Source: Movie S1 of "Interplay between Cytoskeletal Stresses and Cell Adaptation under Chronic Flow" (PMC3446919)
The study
The authors grow MDCK cells (canine kidney epithelial line) in a fibronectin-coated microfluidic channel, apply steady fluid shear stress, and use a FRET stress sensor built into α-actinin to follow the stress in that protein and the arrangement of the actin cytoskeleton.

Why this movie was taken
It is the structural view of cells exposed to flow without inhibitors; a separate movie shows FRET ratio. Cells are transiently transfected with actinin-sstFRET. This greyscale movie shows only the CFP (Cerulean, donor) channel, used here as a label for where actinin, and by co-localisation F-actin, is located; it is not a stress map. Only 20–30% of cells are transfected on average, so unlabelled neighbours may be present but unseen. Single panel, live fluorescence imaging, 63× oil objective, 37°C. Shear stress is 0.74 dyn/cm²; an arrow at top left marks the start of flow. Images every 2 min, stated total 3 h (the 76 frames in the file would span about 2.5 h). No clock or scale bar is visible in the first and last frames.

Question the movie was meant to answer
Does the distribution of labelled actinin/F-actin in the cells change after flow starts, and if so when and where?

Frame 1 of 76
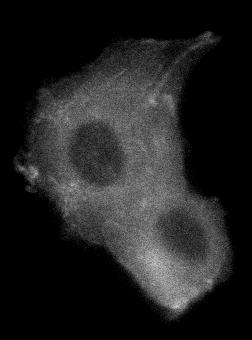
These MDCK cells, derived from canine kidney epithelium, resist fluid drag through an actin cytoskeleton that α-actinin crosslinks into networks and bundles, which anchor at adhesions to the fibronectin and at junctions with neighbours. In other work, flow over epithelial cells prompts them to rebuild this scaffold, often by shifting actin between basal fibres and the cell periphery. The experiment asks whether a gentle, steady shear does so here; the Cerulean donor shows where actinin is, and not how much stress it carries.

No flow arrow is present yet, so this is probably the resting state. Two nuclei exclude the large actinin probe and stand out as dark ovals, most likely marking two adjoining transfected cells, although no actinin-rich junction separates them clearly. Most actinin is diffuse through the cytoplasm, probably a mix of soluble protein and fine cortical mesh, with only a few faint short fibres. The larger cell appears to concentrate it in one long bundle running into a tapered protrusion, which looks like a tensed, anchored edge, and in small ruffle-like clumps at the opposite margin. Actinin signal is also high beside the smaller nucleus and toward the pair's far tip; without a visible boundary it could belong to either cell, or to a thick zone where they overlap. The seemingly empty surroundings may contain untransfected neighbours that constrain these edges.

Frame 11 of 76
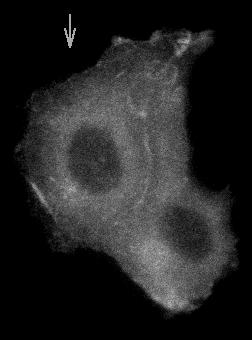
Flow has only just begun, with the arrow appearing about 20 min in, so most of this remodelling belongs to resting cells and is the baseline any flow response must exceed. Within minutes, actinin gathers into a curling, ruffle-like ribbon at the base of the protrusion's bundle. The ribbon arches from beside the larger nucleus to the concave free edge and so outlines a rounded cell end: most likely the upper rim of the second cell, lying against or over the first. It then breaks up, and its brightest patches appear progressively closer to the protrusion, which now carries ruffles instead of a clear long bundle. Such turnover suggests Arp2/3-driven ruffling of an advancing edge, though slightly sharper focus may exaggerate it.

A thin actinin seam now runs down from the ribbon between the two nuclei and persists. It is probably their junction, with the second cell extending up beside the first; a dorsal fold is the alternative. The protrusion's bundle began beyond the ribbon, which fits its being part of the larger cell. At the opposite margin, ruffle clumps have given way to a straight bundle with faint lamella outside it, probably a contractile edge cable. It formed before the arrow, so flow did not trigger it.

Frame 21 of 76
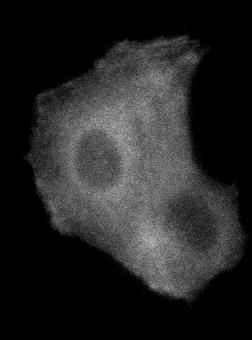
In the first 20 minutes of flow, the smaller cell shifts its body toward the larger cell's protrusion end. Its nucleus, nearly still before flow, moves about a quarter of its length, and the pair's far tip pulls in by a similar distance, while the larger nucleus moves much less. This suggests that adhesion at the far tip yields or is drawn in by contraction; the timing fits a flow response but does not prove one.

The larger cell seems to exchange ruffles for fine bundles. The actinin-rich folds on its protrusion go within minutes, and by 40 min several thin, roughly parallel fibres run through that region, probably basal or marginal bundles between adhesions. The edge cable fades within about 4–6 minutes and the faint lamella outside it withdraws; a weak edge line is only starting to return at the lower corner. Flow could trigger this through shear-sensitive Rho-family signalling, but ruffles were already turning over before it began.

Focus softens about 4–6 minutes after onset and the larger nucleus looks paler, so a changed focal plane could hide dorsal structures and reveal basal ones. The bright seam between the nuclei goes, but a dim groove briefly occupies its place, as expected between two cell bodies in contact, so the junction reading stands. Elsewhere, actinin stays mostly diffuse.

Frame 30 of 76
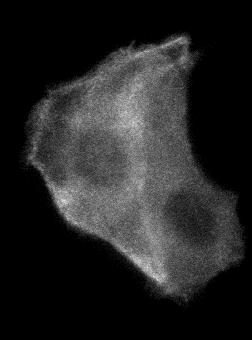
Between about 20 and 38 minutes of flow, the larger cell shifts actinin to its periphery, consistent with building a marginal cable. The ratio of edge to interior actinin rises from about 0.6 to 0.8, passing its pre-flow value of just under 0.7 at around 25 min. Accumulation starts as patches at its lower corner and along the margin toward the smaller cell, then extends into nearly continuous edge lines. The protrusion's parallel fibres give way to one strong edge bundle, with a second actinin-rich spot beside its tip, and the lower corner rounds off, as expected if myosin tension is pulling the margin taut, although actinin's position alone does not report tension. Faint lamella lies outside the cable in places. RhoA-driven bundling is a plausible cause, but the delay could equally reflect spontaneous turnover.

A broad actinin-rich band also builds up between the nuclei, with an abrupt drop in signal on its far side. This supports the junction reading, with the dimmer second cell extending up alongside the first, though a dorsal fold remains possible. The larger nucleus blurs late, so focal drift may exaggerate some gains, but the gradual spread along the edges argues for real redistribution.

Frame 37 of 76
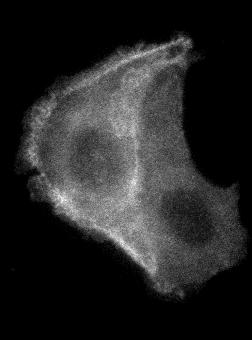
Between about 38 and 52 minutes of flow, the larger cell keeps its marginal cable while pushing new lamella out beyond it. The cable on the protrusion's outer edge becomes a sharp, continuous line set inside a ragged fringe, and a small lobe emerges at the lower corner around 44 minutes, then enlarges beside a notch. This suggests Arp2/3-driven spreading outside a contractile, actinin-crosslinked arc; the lobe could instead be a bleb that is gaining a cortex.

Actinin between the nuclei condenses from a broad band into a narrow seam, first near the lower side of the larger nucleus and then upward. The seam now divides brighter from dimmer cytoplasm, favouring a junction between cells expressing different amounts of probe, probably reinforced by junctional actin. The smaller cell stays mostly diffuse, so remodelling is uneven. The larger nucleus sharpens too, so focus may exaggerate the narrowing, but the lobe's stepwise growth is harder to explain that way. Flow remains only a possible trigger.

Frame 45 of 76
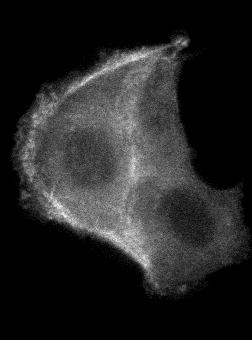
Between about 52 and 68 minutes of flow, the larger cell turns patchy protrusion into a broad front along its outer margin. The notch beside the lobe fills within the first 6–10 minutes, and the lobe merges into a continuous ragged fringe, which favours lamella over the bleb I had considered. The cable now runs almost unbroken inside this fringe, and from about 60 minutes short actinin-rich spikes point inward from its lower stretch, perhaps fibres linking it to adhesions.

The larger cell's nucleus and the seam shift slightly toward this front, and the smaller cell's nucleus even less, so the front may be drawing the cell body along, but only weakly. The seam stays strongest beside the larger nucleus, weakens just below it, and becomes traceable farther down, where the smaller cell's dimmer cytoplasm bulges against it. Such a shared, deforming boundary strengthens the junction reading. The smaller cell's concave edge retracts near the protrusion, suggesting mechanical coupling. Persistent polarity could be flow-guided or spontaneous.

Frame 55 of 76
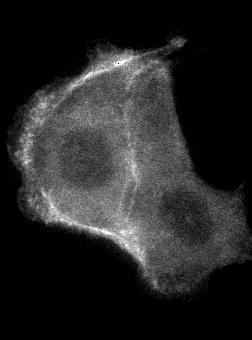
The two cells now organise actinin along their shared boundary. Between about 68 and 88 minutes of flow, the broad actinin band above the seam condenses into a line that runs nearly from the protrusion to the lower margin. By the end it curves around the smaller cell's upper end, strongly favouring a cell-cell junction over a dorsal fold. Below the larger nucleus it splits into two strands, perhaps cortices on either side of an oblique or overlapping contact.

The smaller cell's upper end rounds and draws back from the protrusion. The protrusion's lower arm, which ran along the smaller cell's rim, shrinks with it, and what remains thins to a strand continuous with the larger cell's cable, like a retraction fibre still anchored at its tip. This strand therefore most likely belongs to the larger cell.

The larger cell's cable strengthens along its upper and lower stretches, while new lamella fans out above it and a notch reopens in the outer front. Protrusion is therefore local and cyclic, probably balancing actomyosin tension. Slight focus change could sharpen the seam, but not produce this retraction.

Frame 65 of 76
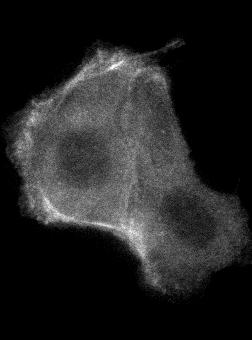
Between about 88 and 108 minutes of flow, the larger cell's marginal actin becomes uneven. Its long upper cable dims and breaks into shorter, partly separate bundles, while spiky lamella persists outside, suggesting that local crosslinking or tension is being released as protrusion continues. The outer front grows angular instead of advancing evenly. The lower cable persists, and its inner end flattens and moves inward, as expected of a bundle still under myosin tension between anchored ends.

Along the shared boundary, actinin stays continuous until about 106 minutes, then loses roughly half its contrast beside the larger nucleus while remaining visible around the smaller cell's upper end. The cells stay together, so this is probably remodelling or a slight focus change, not separation. The anchored strand thins and its tip swelling shrinks late, fitting a retraction fibre losing material. The smaller cell's concave edge still withdraws near its upper end, but more slowly than before, and lower down it holds its place. No shared alignment with flow is evident.

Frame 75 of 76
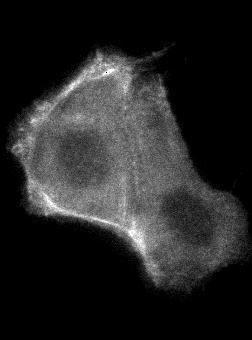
Between about 108 and 128 minutes of flow, the larger cell shifts from protrusion to contraction along much of its outer margin. Lamella between the front and lower corner withdraws from about 118 minutes, leaving a smooth, concave edge, while a ruffle-like clump persists at the front's tip. The upper cable rejoins into a nearly continuous bundle, so the release I suggested was transient. The lower cable also looks smoother and more even. Myosin tension between adhesions could explain this shape.

The junction seam regains contrast below the larger nucleus, though it stays weak beside it, supporting remodelling or focus change over separation there. At its upper end, however, the smaller cell loses its actinin-rich arc and a dim cleft opens, while actinin gathers on the larger cell's side. The contact may be peeling locally, or the smaller cell's tip thinning. The retraction fibre dims and shortens.

Actinin is now more peripheral than before flow. The study's companion cell kept without flow shows no such shift, which makes flow a likelier trigger, but single examples cannot establish it as the cause.

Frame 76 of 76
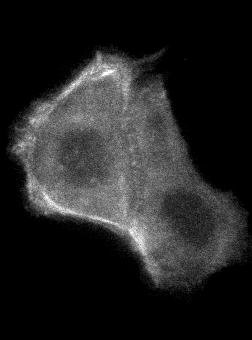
In these last two minutes, at about 130 min of flow, the larger cell keeps its contractile architecture. Actinin stays in the upper and lower marginal cables, the outer edge between them remains concave, and the ruffle-like clump persists at the front. These structures hold their shape, so tension and anchorage are probably near balance here.

The clearest change is in the retraction fibre, which loses roughly a quarter of its length from the free end and now curves, as expected if its tip has let go of the substrate and its membrane and actin are being drawn back. The smaller cell's upper tip blunts slightly, but the dim cleft does not clearly widen, so the suspected peeling has not progressed. The seam's two strands blur into one broader band, a change small enough to be focus.

The movie thus ends with actinin more peripheral, mainly in the larger cell, while the smaller cell stays mostly diffuse. Whether flow drove this remains open.

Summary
MDCK cells balance lamella protrusion against actin bundles, which α-actinin crosslinks and adhesions and junctions anchor. Here the Cerulean donor shows actinin location in two cells. Before flow, which began about 20 min into the movie, actinin was mostly diffuse, but a ruffling rim, probably the smaller cell's, and an edge bundle already turned over within minutes. During the first 20 min of flow, these faded, thin parallel fibres appeared in the larger cell's protrusion, and the smaller cell's nucleus moved about a quarter of its length as the pair's far tip pulled in. Between 20 and 38 min, actinin gathered along the larger cell's margin. By 68 min it formed a long cable inside a ragged lamella, and a seam, probably the cell-cell junction, divided the pair. By 88 min the smaller cell's upper end had rounded and drawn back from the protrusion, which thinned to a probable retraction fibre. The upper cable broke up by 108 min and rejoined by 128 min, as part of the lamella withdrew. At 130 min the fibre was shortening, while the smaller cell stayed mostly diffuse.

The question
Yes for when and where, only partly for why. Labelled actinin changes distribution after flow starts, and because it co-localises with F-actin, actin probably does too. The ratio of edge to interior actinin is just under 0.7 before flow, dips to about 0.55 at 10 min of flow, partly through a focus change, passes its starting value at about 25 min and stays near 0.85 from about 65 min on. Frame 21, at 20 min, shows mostly diffuse signal with thin fibres; frames 21–30 cover the first marginal accumulation, and frame 45 shows the established cable and seam. Frames 65 and 76 show that peripheral actinin persists while its details turn over. The change is strongest at the larger cell's free margins and probable junction, with no clear alignment to flow. In the companion static movie the same ratio stays near 0.75, although one concave edge there still strengthens a bundle. A cell under flow with Gd3+ reshapes and gathers patches but builds no comparable continuous cable. These comparisons favour a flow response, but each is a single example, remodelling here preceded flow, and focus shifts affect some contrasts.

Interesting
First, marginal build-up exceeds the pre-flow level only after about 25 min of flow. The companion FRET movie shows the same pair: its ratio climbs, partly before the arrow, to a high about 20 min into flow and falls most of the way back by 130 min. Related actinin sensors read higher FRET as lower force (PMC5864927), so actinin stress may be low while the cable assembles, and the cable may not start out highly tensed. I am confident of the delay but not its cause. Varying flow onset and imaging a RhoA sensor with phospho-myosin staining would test this.

Second, neighbours respond unequally: the larger cell builds most of the cable, while the smaller stays diffuse but moves its body soon after flow starts. Adhesion, tension or probe expression could differ. The asymmetry is clear, its origin unknown. Phalloidin and adhesion staining, with expression measured across many pairs, would separate these.

Third, the lower cable meets the seam and appears to continue along the smaller cell's margin (frames 45, 65 and 76), so the cells may share a mechanically coupled cable. I am moderately sure of the continuity and unsure of the coupling. E-cadherin labelling would confirm the junction; laser cutting on one side should make the other recoil if tension is shared.

